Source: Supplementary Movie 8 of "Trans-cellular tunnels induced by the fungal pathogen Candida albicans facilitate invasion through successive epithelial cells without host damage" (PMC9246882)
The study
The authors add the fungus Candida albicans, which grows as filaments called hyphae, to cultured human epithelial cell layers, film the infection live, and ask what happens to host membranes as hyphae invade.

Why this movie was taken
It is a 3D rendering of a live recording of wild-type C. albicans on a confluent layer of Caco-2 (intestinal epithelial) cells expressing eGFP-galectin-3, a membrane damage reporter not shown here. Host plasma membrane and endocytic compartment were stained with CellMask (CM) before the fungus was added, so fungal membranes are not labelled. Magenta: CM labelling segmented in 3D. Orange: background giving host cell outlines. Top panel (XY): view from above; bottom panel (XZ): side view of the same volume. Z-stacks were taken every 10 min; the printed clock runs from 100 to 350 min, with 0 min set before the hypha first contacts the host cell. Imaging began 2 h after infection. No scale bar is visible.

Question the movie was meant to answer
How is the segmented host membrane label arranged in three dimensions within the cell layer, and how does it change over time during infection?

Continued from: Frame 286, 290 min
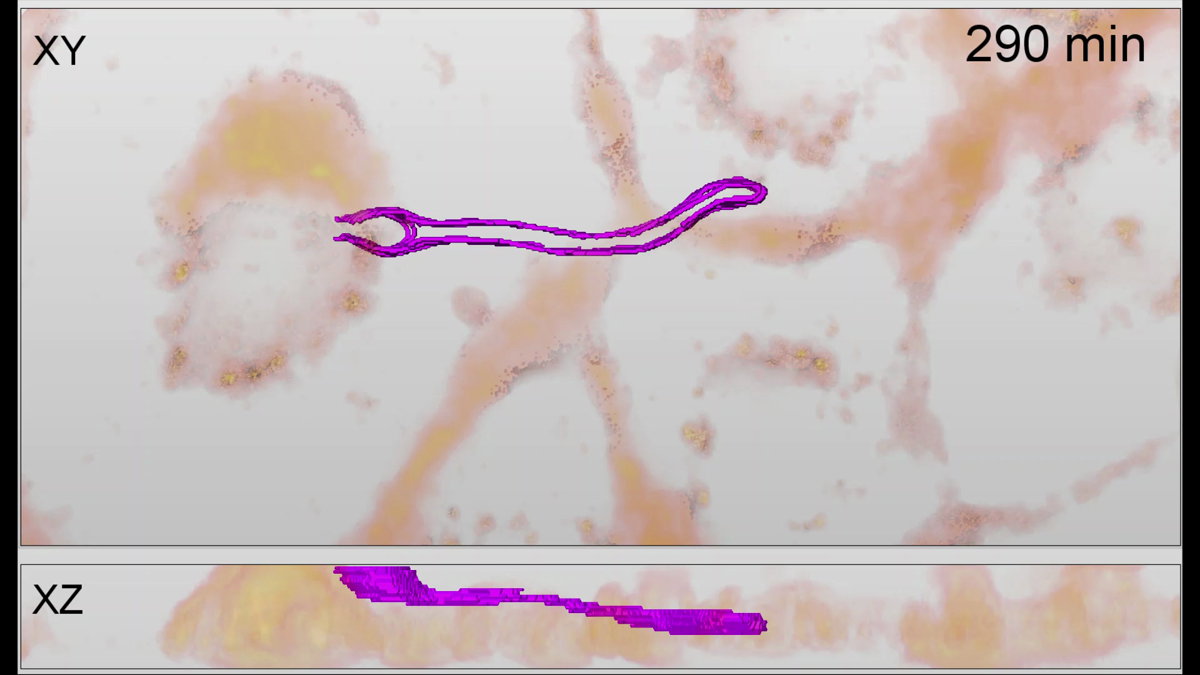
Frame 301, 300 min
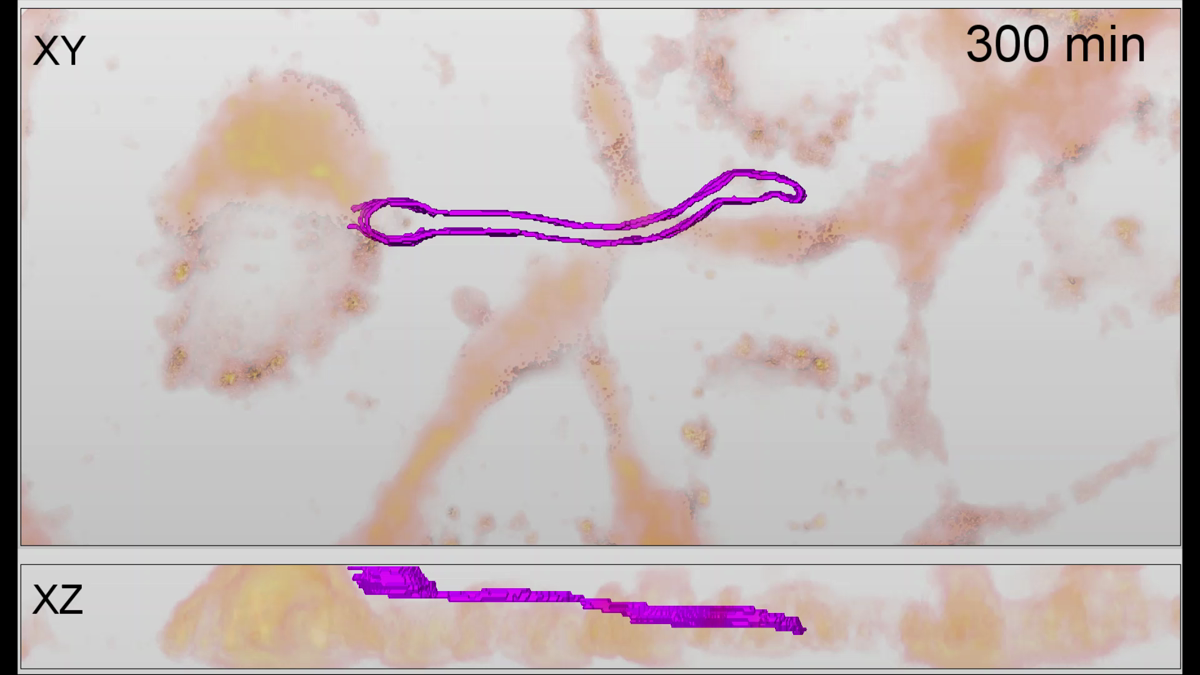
The invasion pocket keeps advancing, and growth at the tip again outweighs sliding. The capped inner end moves about one and a half sleeve widths while the bulb follows by about half a width, most of it shared by the surrounding cells, leaving roughly one width of new sleeve. A width is about 2.6 µm by the scale bar of the study's recording of this site, so the sleeve gains close to 0.3 µm per minute, near known rates of tip extension (PMC7488538).

Host membrane stays closed around the presumed tip, which hooks away from its last heading, dips slightly and tapers. The sleeve just behind is wider, nearly one and a half times its usual width, and looks equally wide in the CellMask recording, so host membrane probably fits the hypha more loosely there.

The bulb is now closed at its outer end and opens into the tube, while the neck band has gone, so that band is no lasting partition. This rounded shape, about twice the tube's width, could suggest a mother yeast cell, but phase shows only an ordinary hypha inside it and the parent yeast lay well outside the entrance. It remains a loose stretch of pocket.

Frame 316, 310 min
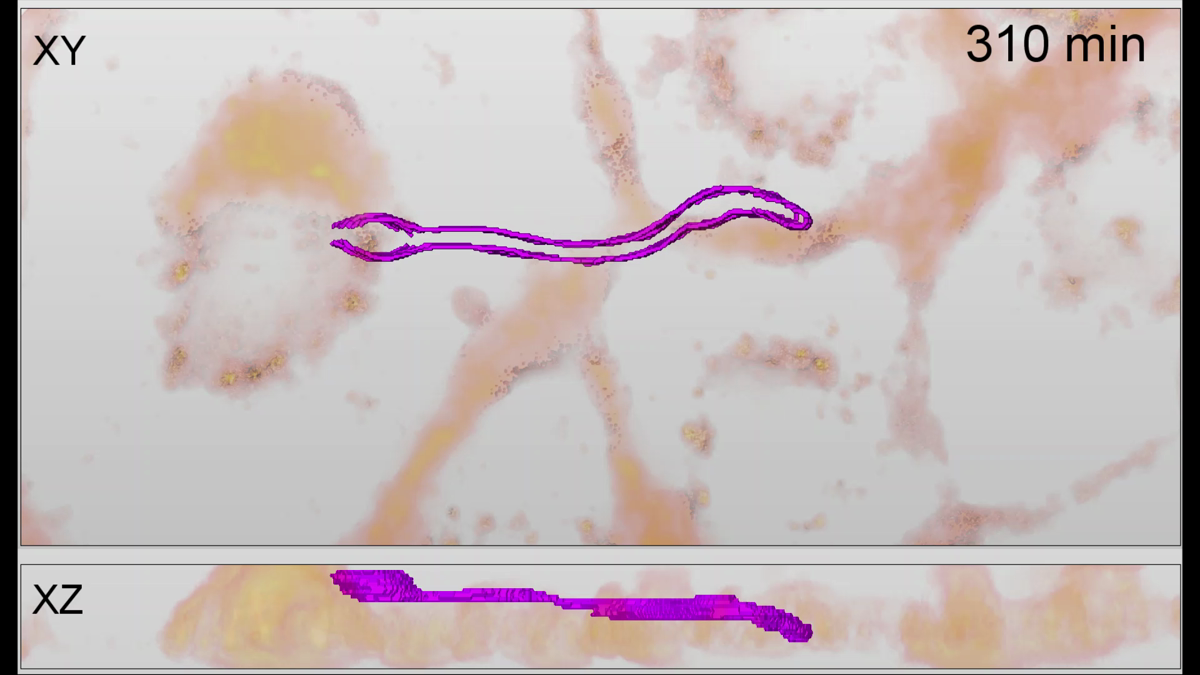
The invasion pocket lengthens at its capped end while the whole specimen shifts beneath it. The bulb, neck and both curves move back by nearly one sleeve width and sideways by a similar amount, keeping their shape. In the study's recording of this site the nucleus and cell borders make nearly the same move, so this backward slide is drift and not the hypha pushing against resistance. Measured against the curves, the sleeve gains roughly one width at the presumed tip, which points to steady tip growth within the second cell.

Host membrane continues to close around that end as it turns further and dips more steeply toward the base, while the stretch behind it rises slightly and stands wider, over one and a half times the usual width. The hypha may be steering or being deflected downward. The first curve moves with the cell border it lies on, so its shift does not count against the border as a fixed point.

The bulb's outer end now opens into two prongs, so its closure at 300 min was not lasting and may have been marginal segmentation.

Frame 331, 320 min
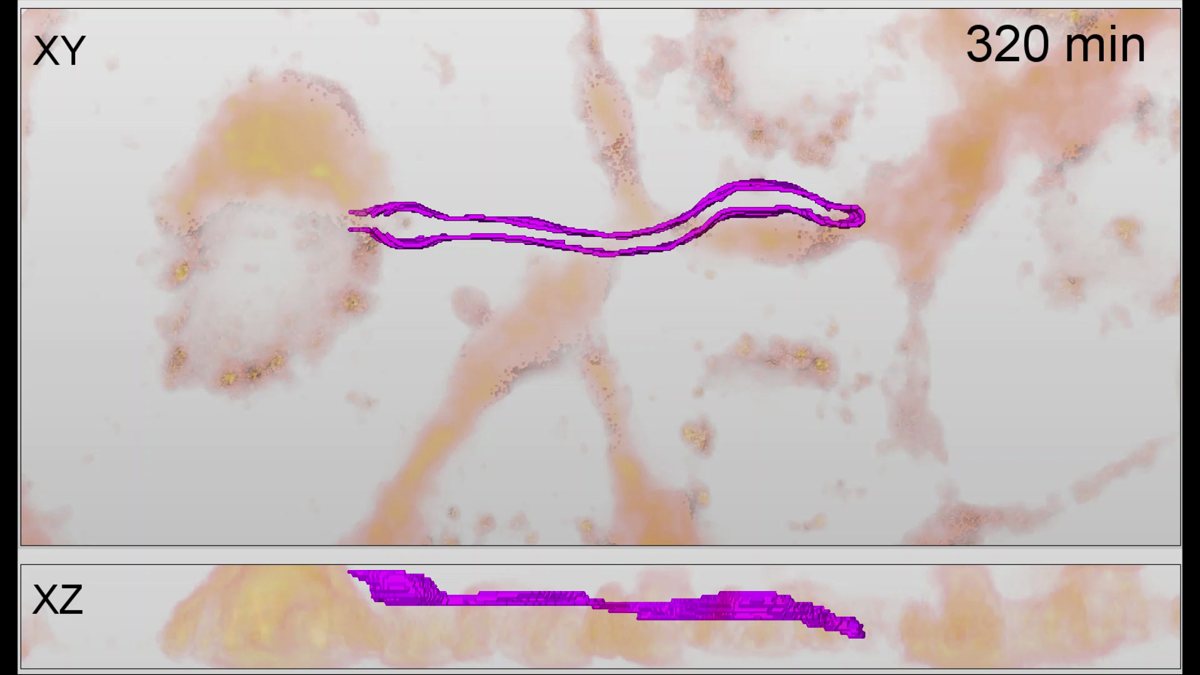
The invasion pocket lengthens while sliding forward, reversing the backward shift at 310 min. The capped end advances just over two sleeve widths. The bulb, neck and both curves follow by about one and keep their shape, leaving roughly one width of new sleeve at the presumed tip. About half of the carriage is again the whole specimen moving, since the surrounding cells return the same way in the study's recording of this site; the other half is the hypha sliding forward in its host.

The presumed tip has stopped diving: its depth barely changes, and it bends back toward its earlier heading. The downward turn was therefore brief, probably a small correction or passive deflection. It is still inside the second cell, with another border ahead.

Host membrane still caps the tip, pinched to a narrow end, while the sleeve around the second curve stays about one and a half times its usual width. The CellMask recording shows the same widening, so it is real slack in the membrane and not a segmentation effect. The bulb's outer end stays open as two prongs.

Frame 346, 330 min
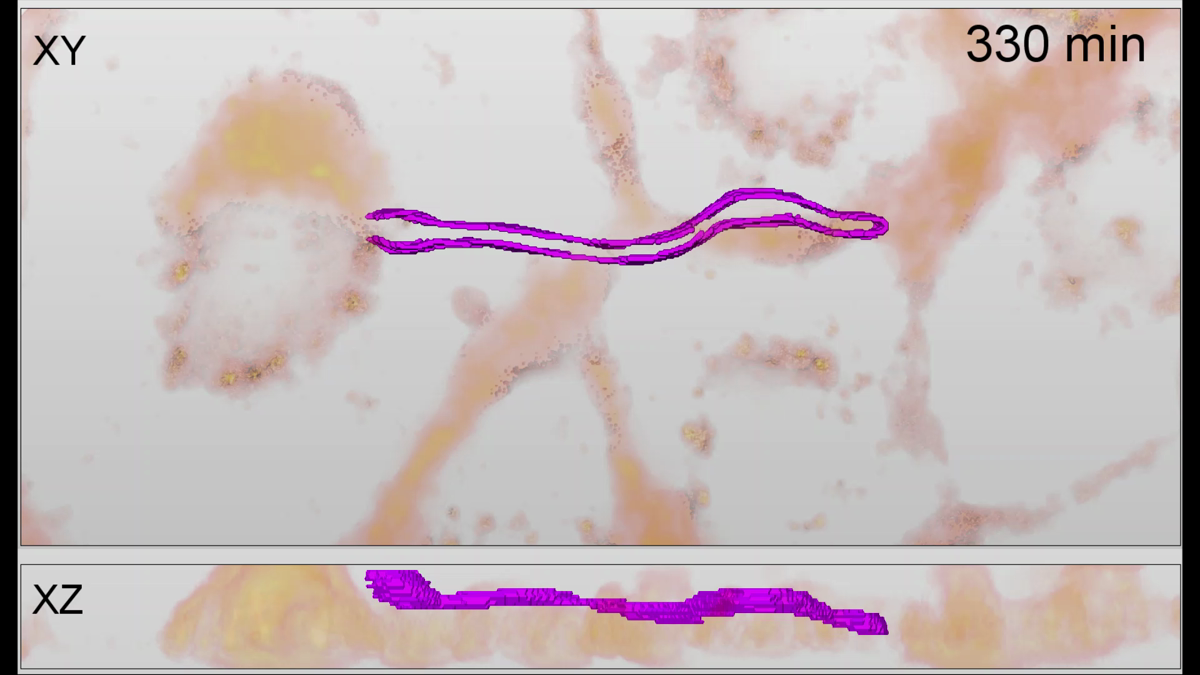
The invasion pocket lengthens at its tip, and the presumed tip now straightens. Its capped end advances nearly one sleeve width, while the bulb and both curves hardly move along the sleeve. Tip growth therefore accounts for nearly all of the advance, with little sliding. Most of the sleeve also shifts sideways by about a third of a width; the surrounding cells move the same way in the study's recording of this site, so at least part of this is specimen movement.

The pinched end seen at 320 min becomes a straight, parallel-walled stretch with a rounded cap, so the pinch was temporary, either in membrane fit or in segmentation. This stretch levels out without a deeper dive. The CellMask recording places its tip still inside the second cell and close to the next border.

Host membrane still follows the presumed hypha, with no visible gap at its tip. The bulb is slightly narrower and its converging outer prongs shorten, leaving a wider opening; its membrane may be settling closer to the hypha, though loss of label or of view could cause the shortening.

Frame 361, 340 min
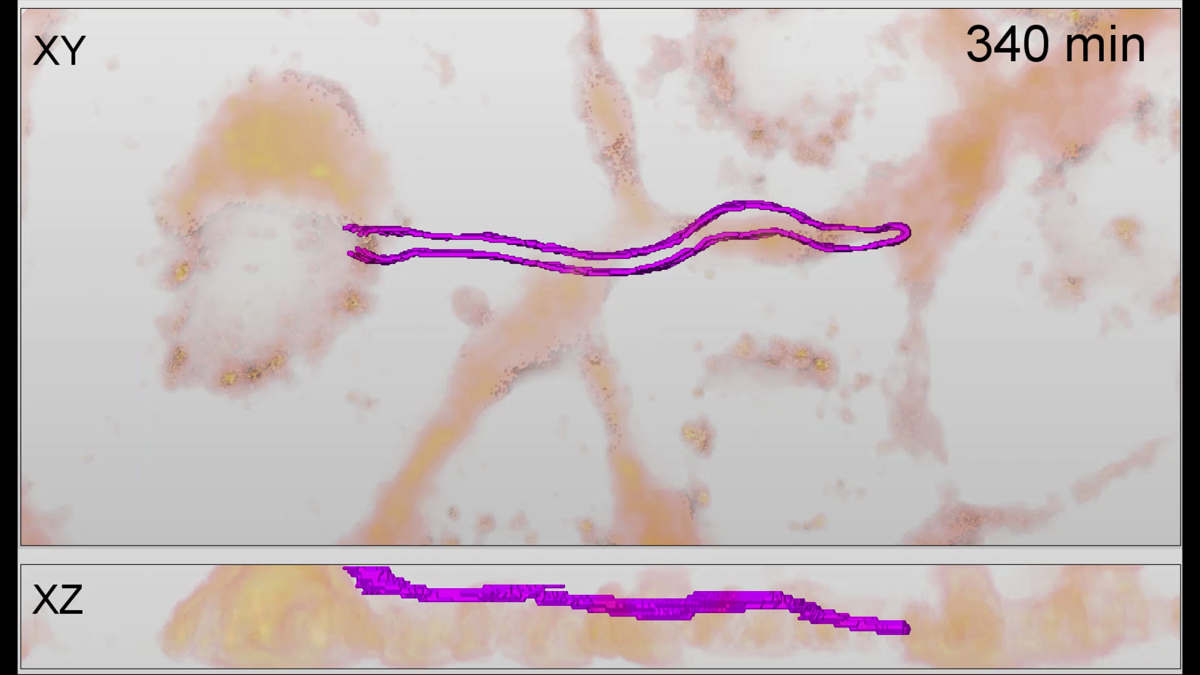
The invasion pocket lengthens at its capped end and reaches the far border of the second cell. The presumed tip advances just under one sleeve width, whereas both curves shift back by about a third to a half while keeping their form. Measured against those curves, host membrane therefore gains just over one width at the tip, still near known hyphal extension rates. Most of the sleeve also moves sideways by about half a width. In the study's recording of this site the cells make nearly the same backward and sideways move, so this is specimen drift, and there is no sign yet that the border pushes the hypha back.

The visible outer end retreats further than the curves and again reaches the top of the imaged volume, so more of it has probably come into view.

Host membrane still closes around the presumed tip, which bends slightly, holds its depth and meets the border in the CellMask recording. A narrow cap with a wider stretch behind it returns, so the pinch at 320 min looks recurrent rather than a single passing event. It may accompany turning of the tip, though segmentation could also produce it.

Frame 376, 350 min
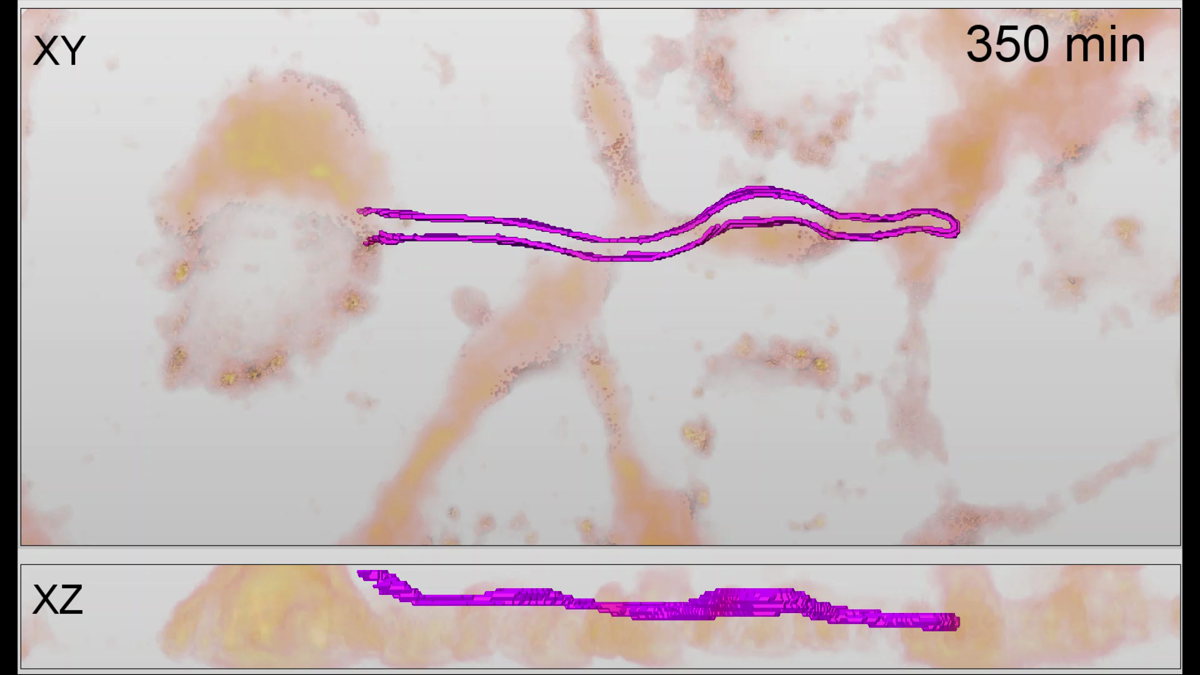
The invasion pocket reaches its greatest visible length as its tip crosses a second cell border, with host membrane still following the presumed hypha. The capped end advances about two sleeve widths. Both curves and the visible outer end move the same way by about half a width, leaving just over one width of new sleeve at the tip. The sleeve also shifts sideways by about half a width with its form kept; the surrounding cells move with it in the study's recording of this site, so this is drift.

The presumed tip rises slightly and levels out as it bends. In the CellMask recording it has just passed the second cell's far border, so the hypha has run through a first and a second cell and is starting into a third. Unlike at the first border, it was not visibly held up.

The narrow cap is again broad and rounded, so the pinch is probably fluctuating fit or segmentation. The bulb has almost gone, leaving near-parallel walls, as if that loose membrane had drawn in around the hypha.

Over 250 min, host membrane lengthened to about 64 µm around the invader and ended closed at its tip. Galectin-3 recorded at the same site shows no bright gathering along the sleeve, which argues against large damage, though brief or small ruptures cannot be excluded.

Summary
Caco-2 cells enclose an invading C. albicans hypha in host membrane: as the hypha extends, membrane is pulled or added around it, forming an invasion pocket. The hypha is unlabelled here, but the study's phase and CellMask recording of the same site shows it inside this sleeve. At 100 min the sleeve is a short tube descending from the top of the imaged volume to mid-depth. Its inner end rises and slides around a vacuole-like body until about 150 min, then lies much deeper and further along by 160 min, a jump too large for tip growth alone and probably a swing of the hypha. From 180 to 220 min the sleeve flattens and runs through the first cell. It meets that cell's border by 240 min, arches and slides back while its tip is held and deflected (240–270 min), and surges into a second cell at 280 min. It then gains about one width, roughly 2.7 µm, of new sleeve per 10 min and starts across a second border at 350 min. The joint slides at 310, 340 and 350 min, and about half of that at 320 min, are specimen drift. The sleeve ends roughly 25 widths long, about 64 µm, S-shaped and closed at its tip, without reaching the base of the layer.

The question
Host membrane is arranged as one elongated sleeve, entering from above and then running mostly sideways within the layer. It starts short and steep (100 min), lengthens and flattens (220 min), and extends through successive bends (280, 310 and 350 min), with label at its leading end in most later frames. It is loose in places: a bulb about twice the tube's width near the entrance (250–310 min), around a hypha of ordinary thickness, and a milder widening in the second cell (310–350 min). The movie answers the question partly. Lengthening and path are clear; continuity is not. From above, much of the sleeve appears as two walls without a roof, which could be missing label, poor axial resolution or thresholding. Galectin-3 at the same site shows no bright gathering along the sleeve, but small ruptures cannot be excluded. The outlines in this rendering are static, so the cells crossed are known only from the companion recording.

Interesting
First, the sleeve passes two cell borders with its end still closed (280 and 350 min). The companion recording places it inside the second cell, and the study's electron microscopy shows another hypha running through three cells, which fits the mainly transcellular route known for intestinal layers (PMC5989070). I am confident of the path, but not of whether one cell's membrane is pushed into the next or sleeves are nested. Mosaic layers with differently labelled membranes, plus a junction marker, would distinguish these.

Second, the sleeve arches and slides back while its tip is at the border (240–270 min), then surges about 9 µm relative to the cells as the arch lowers (280 min). Drift cannot explain this, because the cells move the other way at 280 min. Buckling and release against the border is likely; my confidence is moderate to high. Softening the host cortex or loosening junctions should shorten the delay. The second border caused no visible delay.

Third, the sleeve gains roughly 14 widths, about 36 µm, between 220 and 350 min without visible loss of label at its tip. In oral epithelial cells pocket membrane is largely from the surface, with lysosomes inserting only in pockets longer than about 20 µm (PMC8755444). Membrane addition is likely here, its source unknown. Pulse-labelling the surface and endosomes separately, or blocking exocytosis, would test this.

